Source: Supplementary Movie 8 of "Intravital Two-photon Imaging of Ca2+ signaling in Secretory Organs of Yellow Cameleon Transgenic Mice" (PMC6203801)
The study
The authors use transgenic mice carrying the genetically encoded FRET calcium indicator YC3.60 to follow intracellular calcium in pancreas, salivary gland and lacrimal gland, in isolated organs and in living animals, during drug stimulation.

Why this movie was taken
It is the lacrimal gland example of the imaging in living animals. In a urethane-anaesthetised YC3.60 mouse the gland was exteriorised, held under a coverslip and imaged by two-photon microscopy (4x objective, 830 nm excitation). Bethanechol, a muscarinic agonist (1 mg/kg), was injected intravenously; the moment of injection is not known from the frames supplied. The paper places the probe in this gland in calponin-positive myoepithelial cells. Single panel: pseudo-colour YFP/CFP ratio, colour bar about 0.35 (blue) to 0.9 (dark red); a higher ratio means higher calcium. The stated acquisition rate is about 1 frame per second, to a maximum depth of 50 µm. A clock is printed at lower left but is hard to read. No scale bar.

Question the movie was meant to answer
Does the calcium signal in the lacrimal gland of a living mouse change after intravenous bethanechol, and if so when, where and for how long?

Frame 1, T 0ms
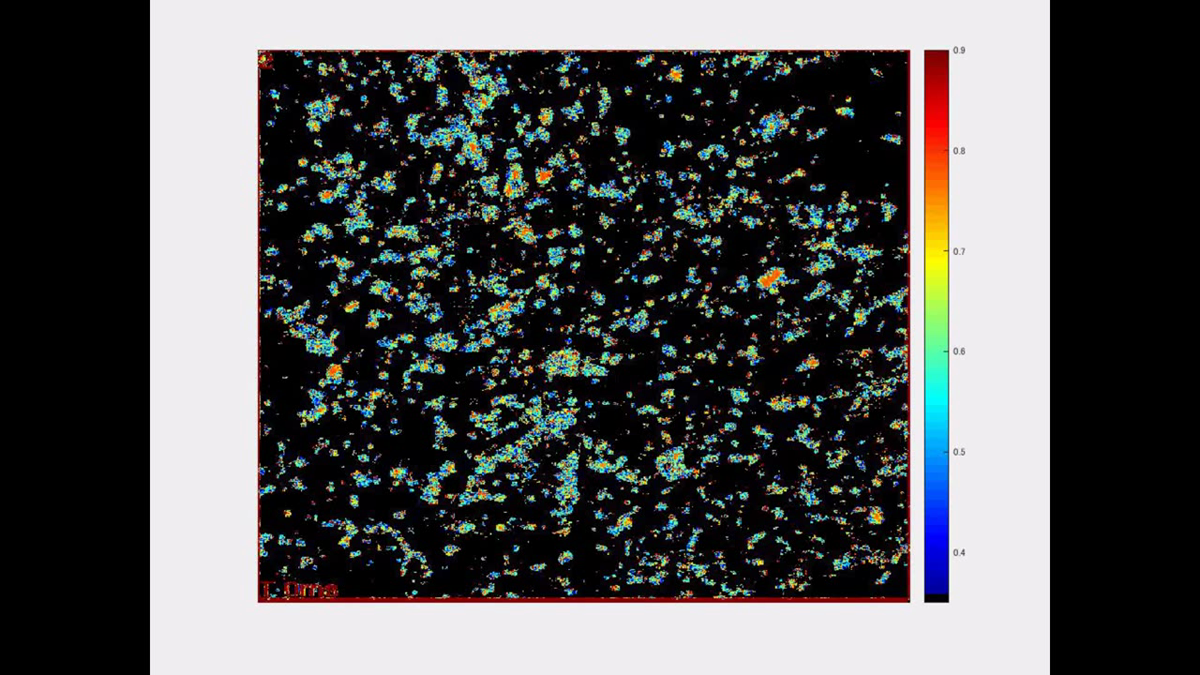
The lacrimal gland secretes tears from acini, small clusters of secretory cells held in a basket of thin, contractile myoepithelial cells. Parasympathetic nerves drive it with acetylcholine. In exocrine glands generally, muscarinic receptors act through Gq and IP3 to release calcium from the endoplasmic reticulum, and calcium entry then sustains the rise. In acinar cells this calcium triggers secretion; in myoepithelial cells it should activate myosin and squeeze the acini. Bethanechol mimics acetylcholine but resists cholinesterase, so a dose carried in by the blood can act for longer.

YC3.60 reports calcium as its calmodulin-M13 hinge closes and FRET rises. Because the paper places the probe in calponin-positive cells, the scattered patches are probably myoepithelial cells or groups of them around acini. The dark gaps lack usable probe signal, so they say nothing about acinar calcium.

The gland looks mostly at rest: most patches mix ratios of about 0.5 to 0.65, with pixel-to-pixel scatter that is largely noise. A few isolated patches sit near 0.75 to 0.8 throughout. They could be spontaneously active cells, cells stressed by the surgery, or autofluorescent spots; a single frame cannot separate these. No coordinated, gland-wide response is evident, and this frame serves as the provisional baseline.

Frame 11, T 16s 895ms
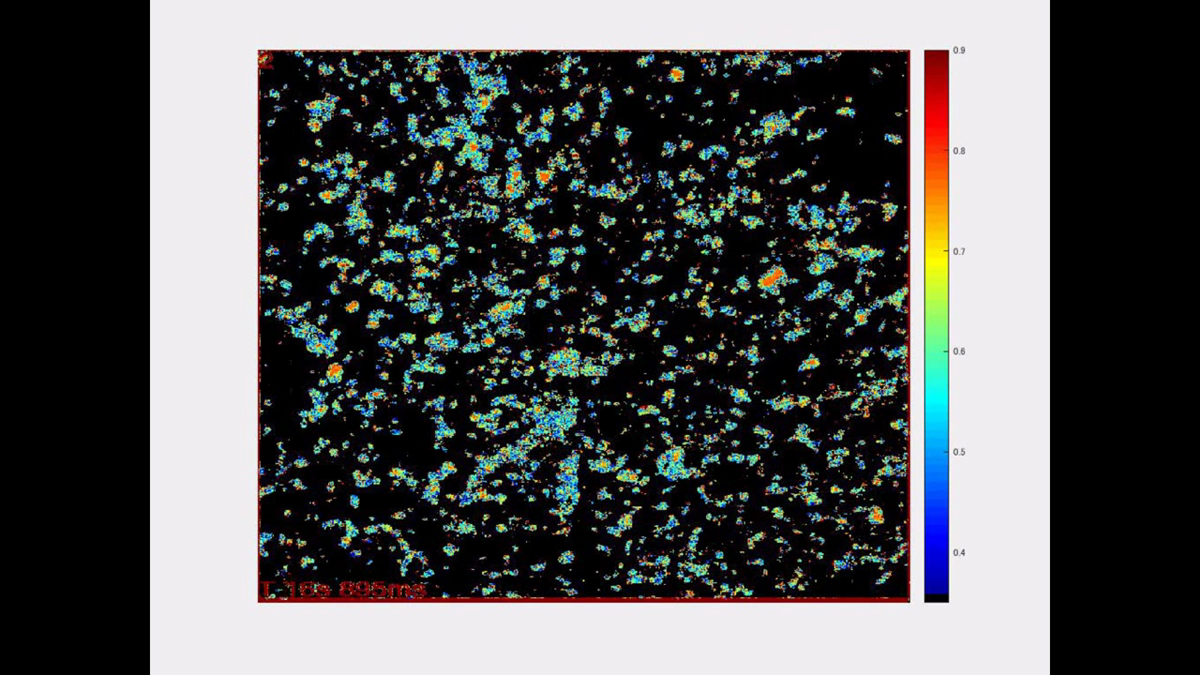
The gland stays at its resting calcium level across these 17 seconds, with no coordinated rise. Most of the probable myoepithelial patches still mix ratios of about 0.5 to 0.65, and the small differences in texture and outline are no larger than expected from noise, thresholding or slight tissue movement. Muscarinic drive strong enough to empty endoplasmic reticulum stores should raise many cells together, so bethanechol has probably not yet been injected or not yet reached the gland at an effective dose. Two time points cannot exclude brief spikes in between.

The same isolated patches remain near 0.75 to 0.8, with neighbours still low. That persistence makes brief spontaneous transients a less likely explanation and favours steadily raised calcium, perhaps in stressed cells, or a fixed autofluorescent contribution. Their high ratio therefore should not be counted as a drug response. The provisional baseline now looks stable.

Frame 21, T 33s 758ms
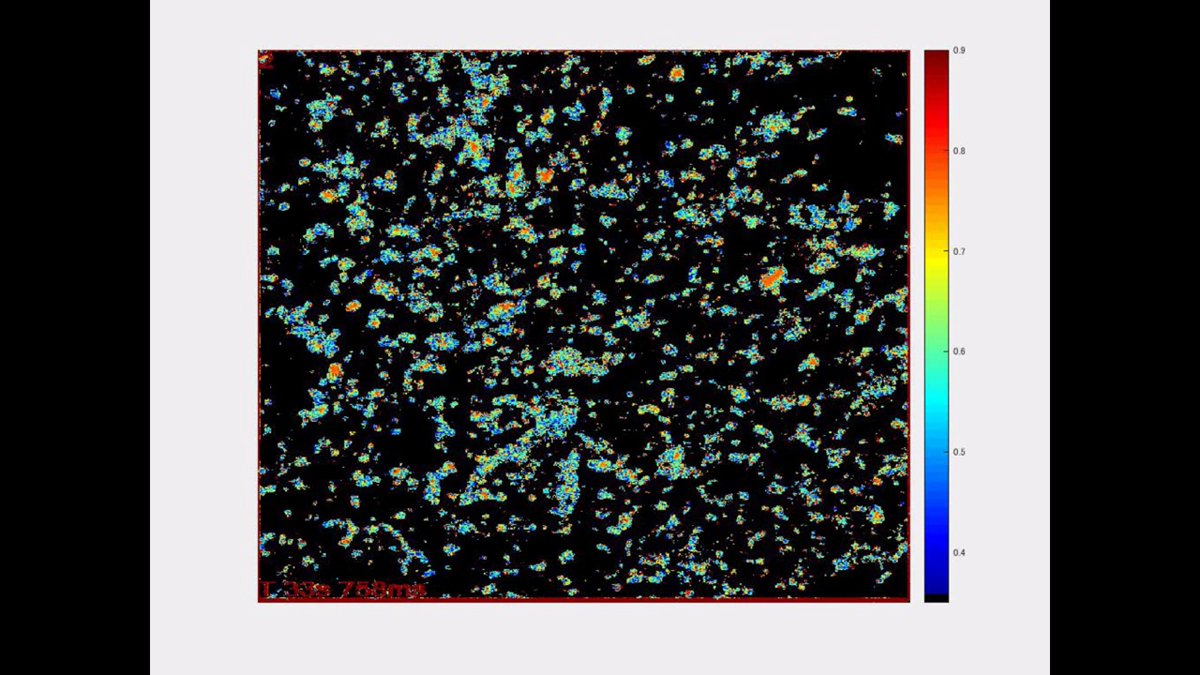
The gland remains at rest half a minute in, with no coordinated calcium rise. Most of the probable myoepithelial patches still report ratios of about 0.5 to 0.65, so effective muscarinic drive has probably not arrived yet, though these frames cannot show when the drug was injected.

What differs is which parts of the tissue pass the detection threshold. Some small patches fragment or fade, while a branching strand in the lower-central gland becomes more continuous, without a consistent rise in ratio. A slight shift in depth from breathing or tissue settling, together with noise, probably explains this better than contraction: the larger groups keep their positions, and contraction driven by calcium should come with a higher ratio.

The isolated high-ratio patches persist at about 0.75 to 0.8 without recruiting their neighbours, so they still look like fixed local features. The clock moves in one step of about 17 seconds here, so a spike lasting a few seconds could go unseen.

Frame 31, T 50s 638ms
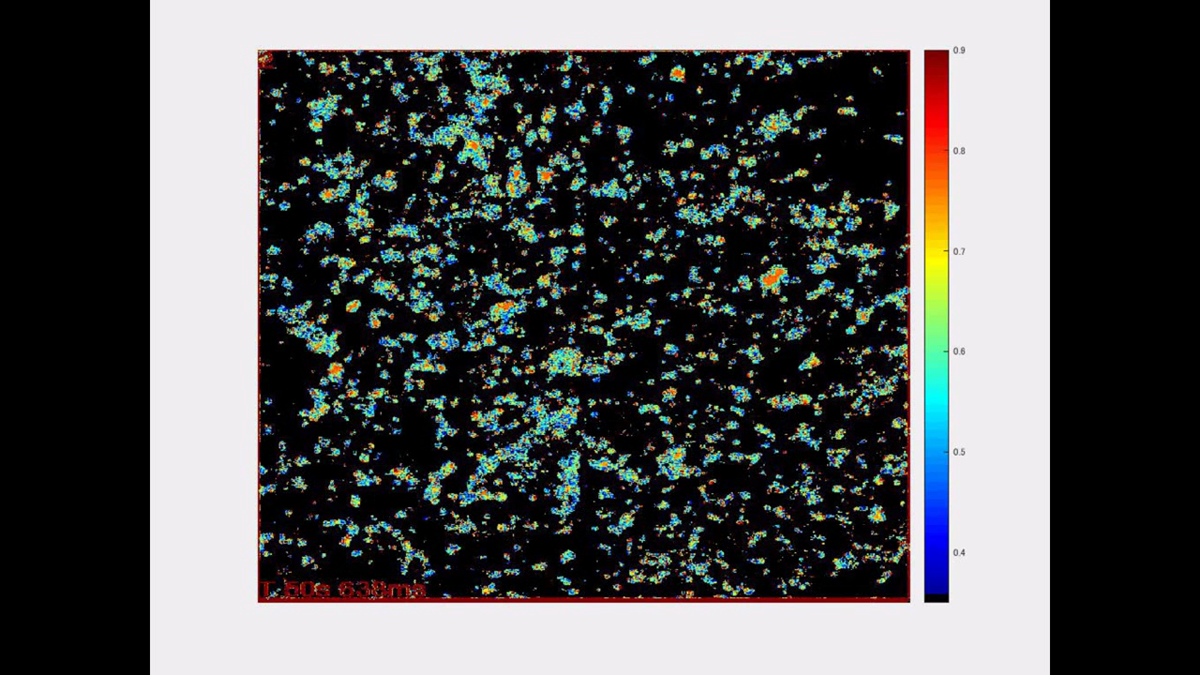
The gland still shows no coordinated calcium response at about 51 seconds. Most of the probable myoepithelial patches stay near 0.5 to 0.65, and the mixed pixels within them do not shift together toward higher values. A mouse's blood circulates within seconds, so an effective intravenous dose should reach the gland quickly. The continued quiet therefore fits a period before injection, although a weak or delayed response cannot be excluded.

The branching strand in the lower-central gland, which had become more continuous, is now breaking up again, and the large group just above it loses part of its side extension. Because this change reverses without a matching rise in ratio, it supports a small shift in depth or noise over contraction. The isolated patches near 0.75 to 0.8 keep their places without spreading to their neighbours. The clock again advances in one step of about 17 seconds, so brief transients remain untested.

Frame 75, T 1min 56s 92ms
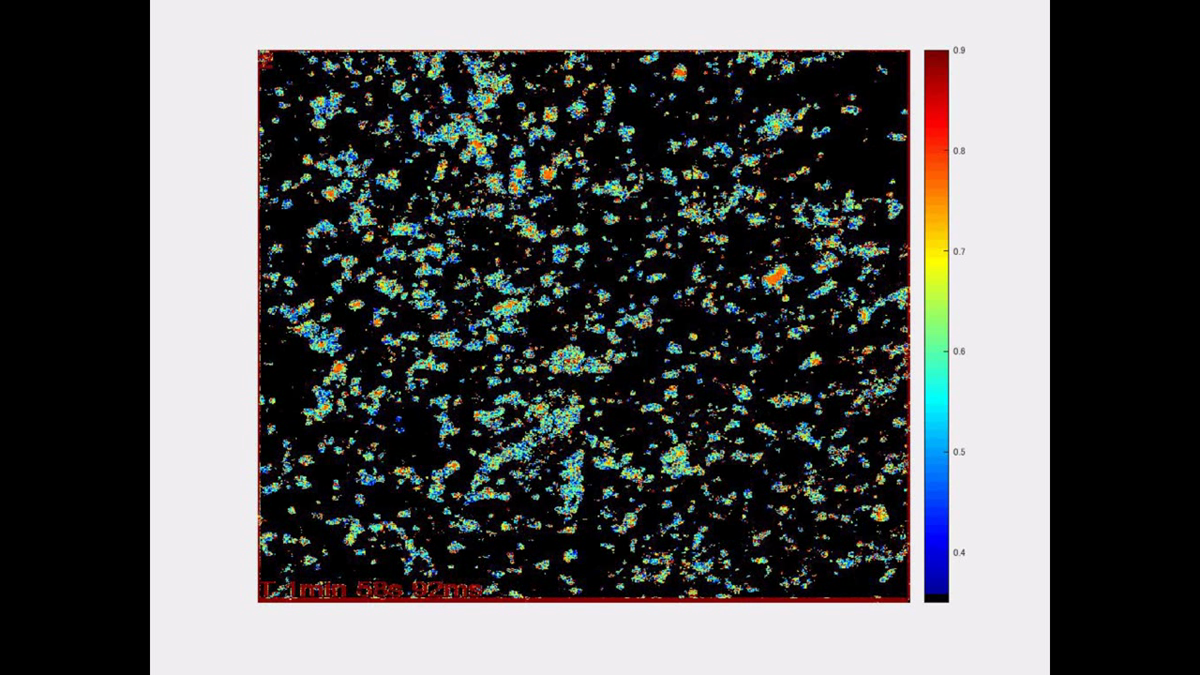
The gland still holds its resting calcium level almost two minutes in (the printed clock fits 1 min 58 s better than 1 min 56 s). Most probable myoepithelial patches keep mixing ratios of about 0.5 to 0.65, and the images within this interval show no coordinated rise or decay. Any muscarinic drive so far is therefore too weak to show at this sampling, or bethanechol has not yet been given.

The tissue has drifted slightly, with widely separated patches moving together in the same direction. That fits the whole gland settling or breathing movement; contracting myoepithelial cells should instead pull neighbouring patches toward one another.

The strongest high-ratio patches persist, but the group in the lower right-centre has lost much of its high core. Not every such patch is a fixed feature, then, though a depth shift could explain this as well as falling calcium. A few more high pixels in the large central group remain within flicker. Updates about 17 seconds apart could still miss brief transients.

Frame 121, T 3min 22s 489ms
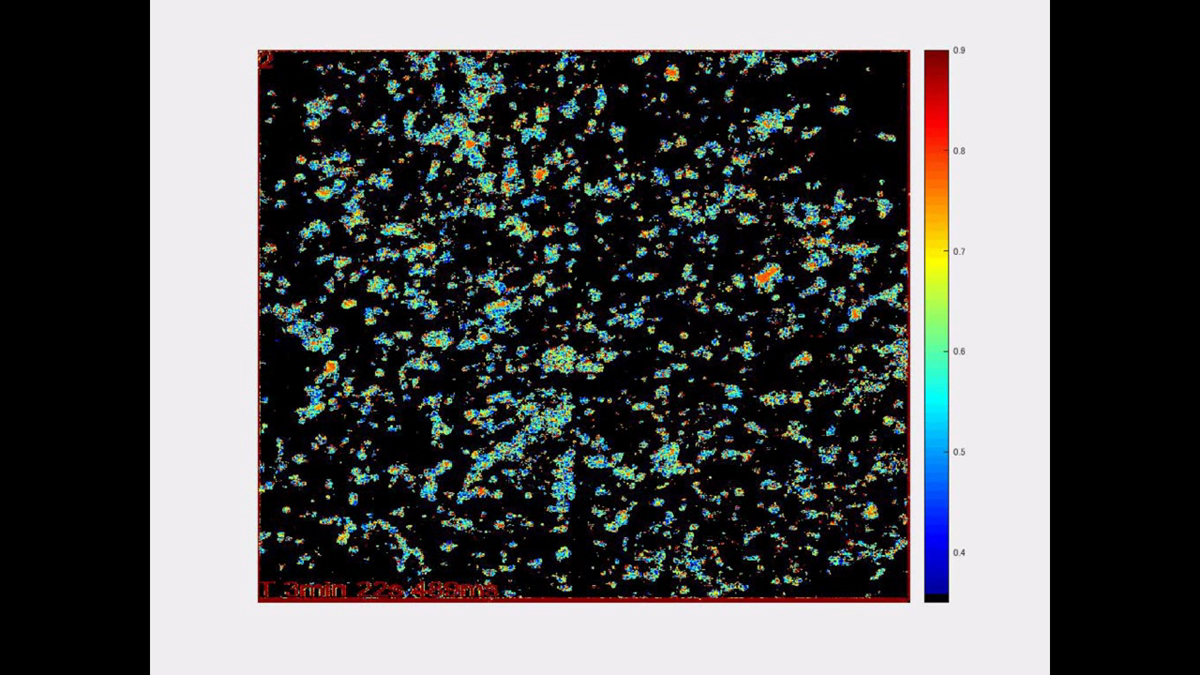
The gland still shows no coordinated calcium rise at 3 min 22 s. Most of the probable myoepithelial patches stay near 0.5 to 0.65, and no wave or recruitment between neighbours appears. Resting cells normally hold calcium low by pumping it out of the cytosol and back into the endoplasmic reticulum, and the steady ratio fits that balance. Either bethanechol has not yet been given, or its effect is too weak or too brief to register in updates about 17 seconds apart.

The large central group has lost the few high spots seen earlier, which supports calling them flicker. The strongest isolated patches remain near 0.75 to 0.8, so their raised ratio has now lasted over three minutes without spreading.

Widely separated patches have moved sideways together again, but back the other way, more than undoing the earlier drift while their spacing changes by only about half a percent. A gradual reversal over more than a minute favours slow settling or recoil of the exteriorised gland over single breaths, and still gives no sign of myoepithelial contraction.

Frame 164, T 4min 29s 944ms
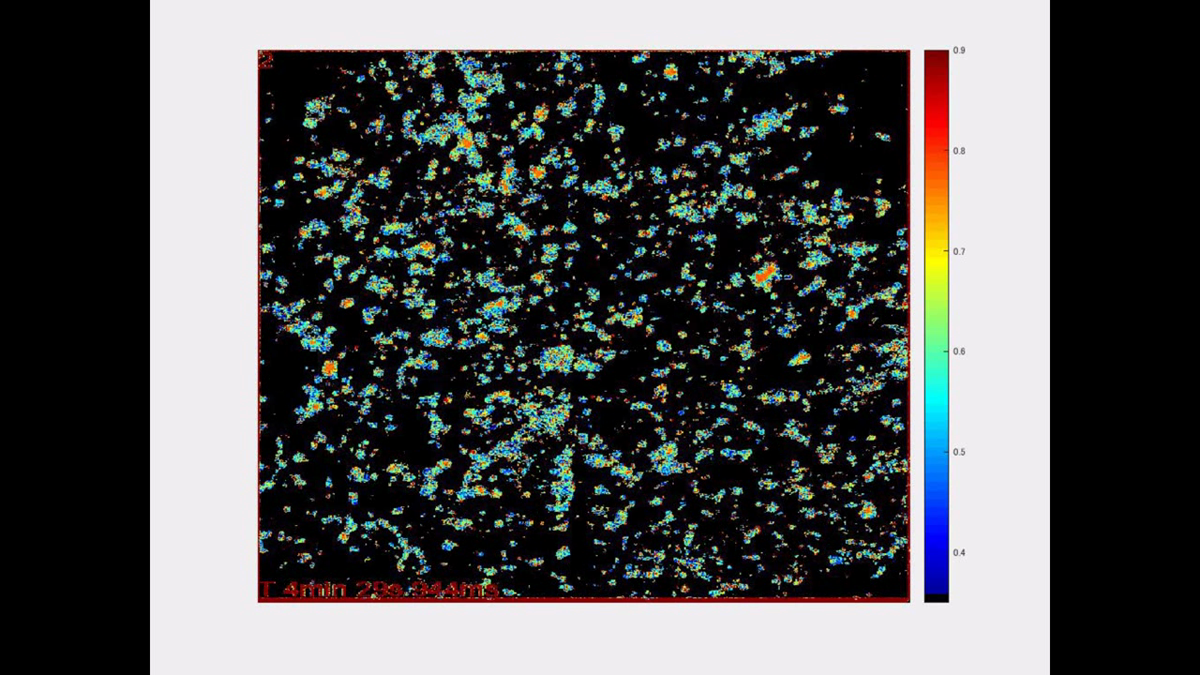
The gland stays at its resting calcium level at 4 min 30 s. The typical ratio across the probable myoepithelial patches is still close to 0.58, as it has been from the start, and no region departs from it as a whole. This long, flat record makes a useful baseline: a shared rise of even a few hundredths would now stand out.

Single patches flicker around that level. A small isolated patch at the left has carried a somewhat larger high core for several updates, but it has varied nearly as widely before. The branched group near the upper edge keeps a high core that is no larger than its usual range, while the spot at the foot of the lower-central strand has weakened. Spontaneous activity in single cells could contribute, but noise in so few points of signal explains such mixed changes as well, and no neighbour is recruited.

The gland has almost stopped drifting and patches keep their spacing, so contraction is not evident. Nothing here yet resembles a muscarinic response.

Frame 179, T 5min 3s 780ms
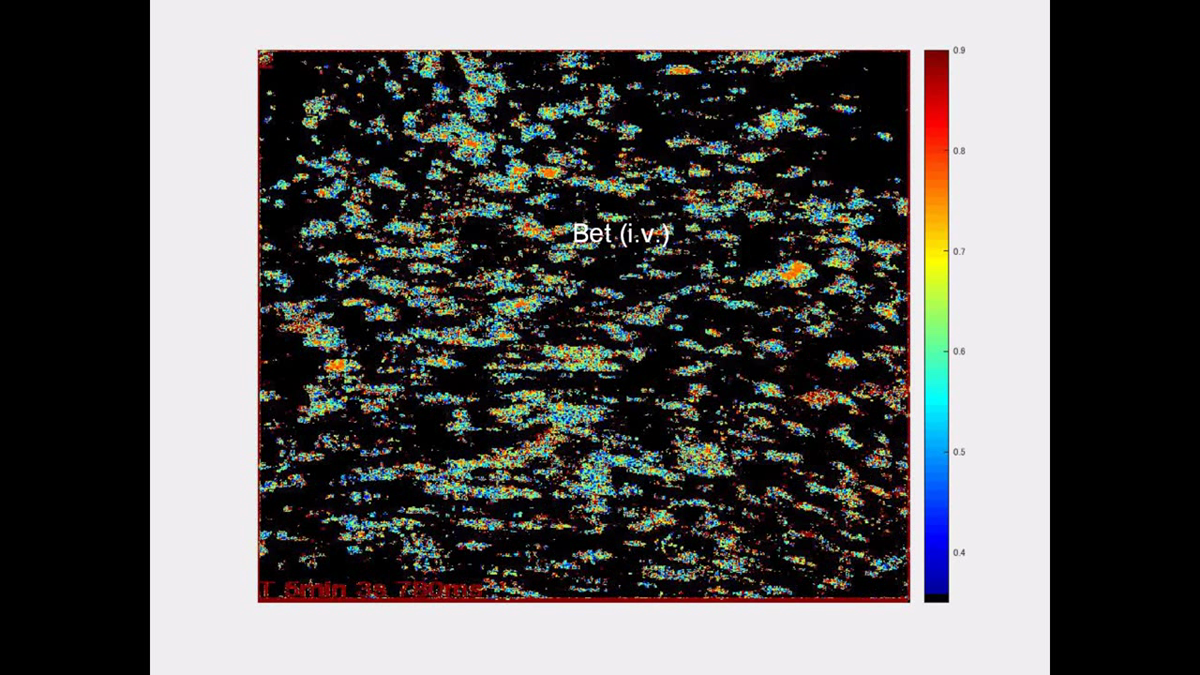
The gland shows a widespread calcium rise by 5 min 4 s, at the first update after the bethanechol label appears (clock about 4 min 47 s). The typical ratio of the probable myoepithelial patches, flat near 0.58 for almost five minutes, jumps to about 0.63. The shift reaches nearly every region, and about half of the patches that can be matched gain more than 0.03, against about one in six between earlier updates. Clusters near 0.85 to 0.9 in the lower-central strand, at the left and toward the right edge are its strongest part. A drug carried in by the blood should reach the gland within seconds, so muscarinic store release fits the speed and the spread.

The gland also moves abruptly: patches smear sideways, furthest in the lower and right parts. Handling at injection, a body movement or gland contraction could each cause this. Smearing mixes neighbouring ratios and should hardly raise their average, but weak signal at blurred edges tends to read high, so part of the jump may be motion. The long-standing patches at 0.75 to 0.8 rise little, as a fixed, calcium-insensitive feature or a nearly saturated signal would.

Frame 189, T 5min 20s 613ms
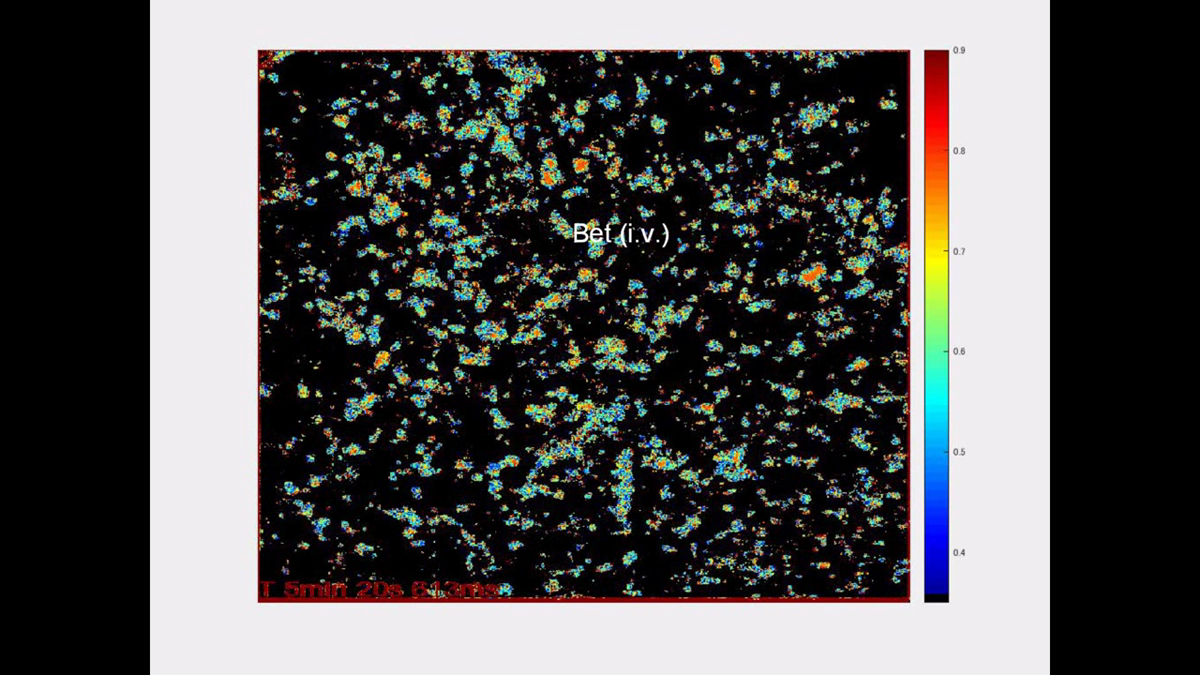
The gland keeps a raised calcium signal about half a minute after the injection label first appeared. The extreme values near 0.85 to 0.9 have gone, but the typical ratio stays near 0.61, about 0.03 above the resting level, and most regions share the shift. About half of the matched patches still sit more than 0.03 above their own baseline. The patches are now compact, so smearing cannot account for this, and a modest, shared muscarinic response in probable myoepithelial cells becomes the likelier reading. A change of focal plane remains possible because the tissue has moved.

The rise is uneven: clear in the upper, left and central gland, and slight at the lower right. The lower-central strand reads about 0.60, down from about 0.70 but above its resting 0.55 to 0.58. The long-standing high patches as a group hardly change, which argues against a shift of the whole ratio scale.

The patches now lie farther right, the left ones having moved more than the right ones. This mainly undoes the sideways stretch of the smeared image, so it is not evidence that the gland is contracting.

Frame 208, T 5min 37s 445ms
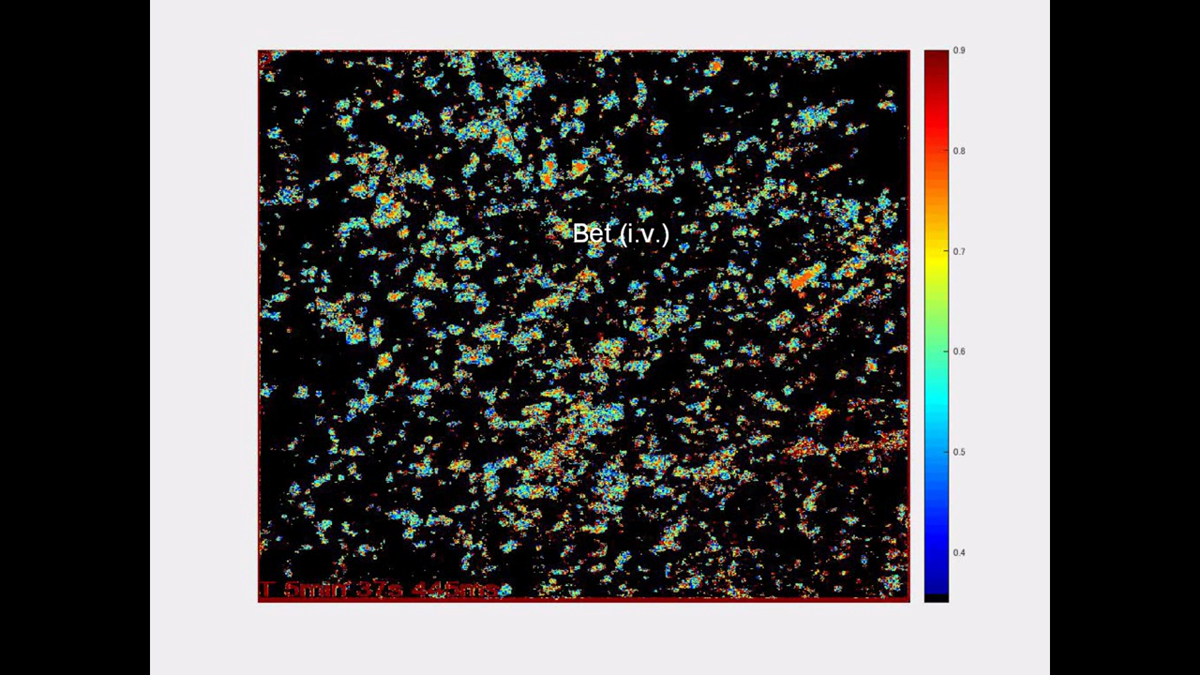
The gland's calcium signal is still raised about 50 s after the injection label first appeared, and it strengthens in the lower part. The typical ratio is about 0.62, against 0.58 at rest, and more than 40% of matched patches stay over 0.03 above baseline. In the lower right, a band of patches reaching the right edge reads near 0.85 to 0.9, and the lower-central strand climbs back to about 0.7. The upper left and upper right are less raised. Continuing muscarinic drive, with cells peaking at different times, could give this pattern.

Motion still complicates the strongest part. The lower and right patches smear and lose shape again, and the long-standing high patch at the right stretches. Blurring spreads weak signal, which tends to read high, so the size of the regional peak is uncertain. The smaller rise does not depend on it, because it was also present in the compact patches at the previous update.

The gland has hardly moved since the last update and its spacing changes by less than one percent, so squeezing is not evident here.

